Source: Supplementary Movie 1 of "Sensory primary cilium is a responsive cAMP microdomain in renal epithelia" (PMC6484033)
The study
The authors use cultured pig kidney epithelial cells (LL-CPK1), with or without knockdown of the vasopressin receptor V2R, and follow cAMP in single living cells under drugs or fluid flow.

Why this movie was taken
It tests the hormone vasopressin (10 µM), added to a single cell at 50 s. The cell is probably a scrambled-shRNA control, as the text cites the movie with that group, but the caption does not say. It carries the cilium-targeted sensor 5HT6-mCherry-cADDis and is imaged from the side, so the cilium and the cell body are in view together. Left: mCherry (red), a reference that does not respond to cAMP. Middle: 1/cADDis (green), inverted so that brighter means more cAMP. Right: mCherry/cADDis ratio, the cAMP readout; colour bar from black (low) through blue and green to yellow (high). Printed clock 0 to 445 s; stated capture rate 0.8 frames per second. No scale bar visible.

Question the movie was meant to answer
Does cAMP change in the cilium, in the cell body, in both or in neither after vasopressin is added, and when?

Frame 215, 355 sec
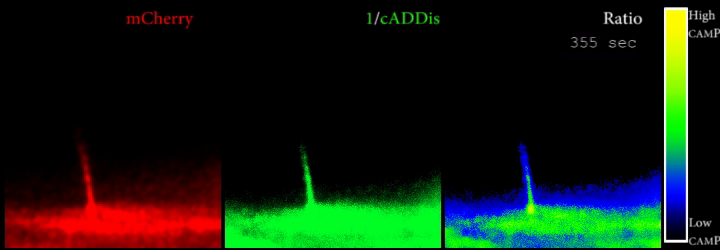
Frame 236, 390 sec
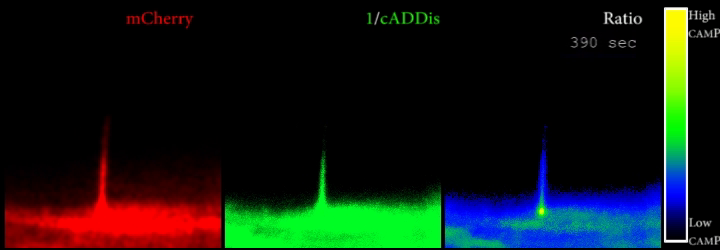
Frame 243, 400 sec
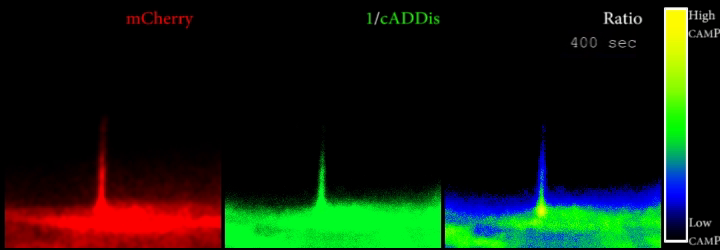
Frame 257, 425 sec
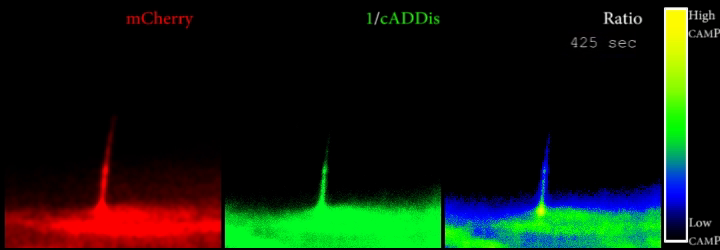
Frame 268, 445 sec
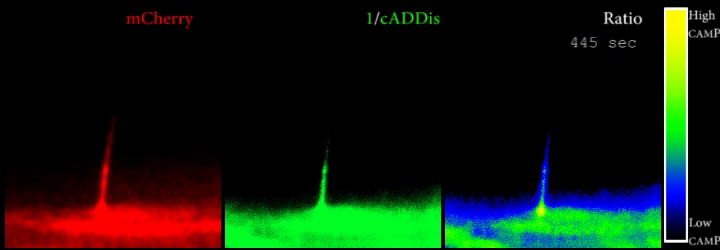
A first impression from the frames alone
Late, out-of-order images may hold the missing onset: cell body and lower cilium pass through an intermediate cAMP reading together. Seen: the 390 s image has the cell back in its 45-50 s position with an upright cilium. The cytoplasm reads about 0.3, between the 45 s level (about 0.2) and the 50 s level (about 0.43), and the lower shaft is also intermediate. By 395-400 s both are higher, and the 430 s mCherry and ratio pictures match those of 50 s. Inference: a sensible order is 45 s, then 390-430 s, then 60 s onward. The onset would then be graded, with neither compartment visibly leading, as expected from fast exchange across the ciliary base or from parallel synthesis. The intermediate image could instead be a blend made during assembly, or the cell could truly have returned to its earlier position.

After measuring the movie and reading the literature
Vasopressin movie is misordered; half-step not trustworthy
In this single-cell vasopressin movie the ten images stamped 390-445 s almost certainly belong near hormone addition, but the one image with a half-way cAMP colour does not follow the same colour-to-signal relation as the others, so it cannot show whether cilium and cell body rise together.

Vasopressin raises cAMP through V2R and Gs. The first reader proposed that the images stamped 390-445 s are the missing onset, in which cell body and lower cilium pass together through a half-way level. This is one cell in one movie, without timestamps or raw data.

The misplacement holds. At the printed step from 385 to 390 s the cell jumps 14 px and the cilium swings from -5 to +3 degrees, landing at zero offset from the 45-50 s image. In 4 of 4 image metrics all 10 late images are closest to images stamped 0-115 s and none to those stamped 120-385 s; the cheapest insertion point is always beside the 45-50 s image. The exact slot, just before or just after it, is not settled, nor is the order inside the block. The movie was assembled from re-used panels: the 50 s image combines the mCherry and ratio of 430 s with the green of 75 s. Movie 2 also re-uses panels; Movies 3 and 4 do not. Fig. 5a agrees by eye, with the intermediate ratio at '50' and a left lean at '400'.

The half-way level does not hold as a cAMP measurement. It is seen in the ratio panel: cytoplasm 0.20, 0.30, 0.42 and lower shaft 0.19, 0.30, 0.38. But at matched, unclipped mCherry and green, 64 of 66 later images share one ratio relation (0.99-1.02) and all 9 earlier images share another (0.66-0.70). The two exceptions are the composite at 50 s and the 390 s image, 0.85 and 0.86. From 390 to 395 s the source channels change by 1% and 4% while the ratio rises 33%. That panels were put on different scales, or swapped, is inferred; which panel is unknown, and a plain gain change does not fit the dim pixels. A plain average of images is not supported.

Green rises over several images in shaft and cell edge, which allows a graded onset. Against relying on it, edge green drifted up before hormone, fell back within the late block, and cytoplasm is clipped. Exchange across the ciliary base was not tested.

The source's averages (N=4) suggest an early ciliary step and slower cytoplasmic ramp, against 'neither leads'; Fig. 9 gives only peaks. Equal vasopressin responses and fast exchange are already discussed in PMC10226274. What is left as new is a caution: this movie's clock and ratio colours should not be used for onset kinetics.

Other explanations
(1) The cell truly returned and cAMP dipped at 390 s: about 5%. For: nothing excludes it without timestamps. Against: 14 px jump in one sampling step to zero offset, 0 of 10 late images resembling the preceding block, panels shared by 50 and 430 s.
(2) The 390 s image is an all-channel average of neighbours: about 3%. Noise fit explains 0.59/0.20/0.27 in mCherry/green/ratio, against 0.91/0.86/0.78 for a synthetic blend. In its favour: the best RGB fit to its ratio panel is frames 32+242 or 32+267, but with residual 6.9, about that of ordinary images (7.4-8.6).
(3) Ratio-only smoothing or contrast ramp, or a green panel taken from another time point (as at 50 s): allowed, within explanation 2. Its ratio noise follows frame 32 (0.47) more than frame 242 (0.31). Its green panel repeats no other image.
(4) True joint graded onset, ratio faithful: about 15%. For: both compartments are half-way in the ratio panel, and green rises in both. Against: the broken channel-ratio relation, n=1 intermediate image.
(5) Cilium leads: undecided. For: Fig. 5a averages (N=4); in this cell upper-shaft green/mCherry rises from 0.2-0.3 to 1.7-2.0 in the 60-75 s block. Against: cytoplasm green is clipped there (0.95-0.98 of pixels), so no comparison is possible.

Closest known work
Nearest, opened by keyword: PMC6484033 (source). Same: vasopressin raises both compartments, and Fig. 5a already shows the intermediate image and both onsets. Different: it is placed at '50', not 390 s. Left as new: only the technical point that the movie's late block is misplaced and two of its later images break the channel-ratio relation.
PMC10226274 (review, opened by keyword): reports Jiang et al. 2019, equal sustained vasopressin responses in cilium and cytosol in V2R-overexpressing IMCD3 cells, and that cAMP diffusion may outrun 3-5 s sampling. The reader's mechanism is therefore already discussed; Jiang itself was not found or opened.
PMC6987203 (Correction, opened): unrelated to this movie. PMC9346484: abstract opening only.

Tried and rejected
All-channel blend (synthetic control): not supported. True return of the cell: disfavoured. A single gain change of the ratio panel: does not fit all intensity bins. Reading cilium against body order from shaft and edge traces: undecidable. Sorting images within the late block: unstable. Published correction to the movie: none found. Images could not be matched to Fig. 5a numerically, because figure files were not available to scripts.

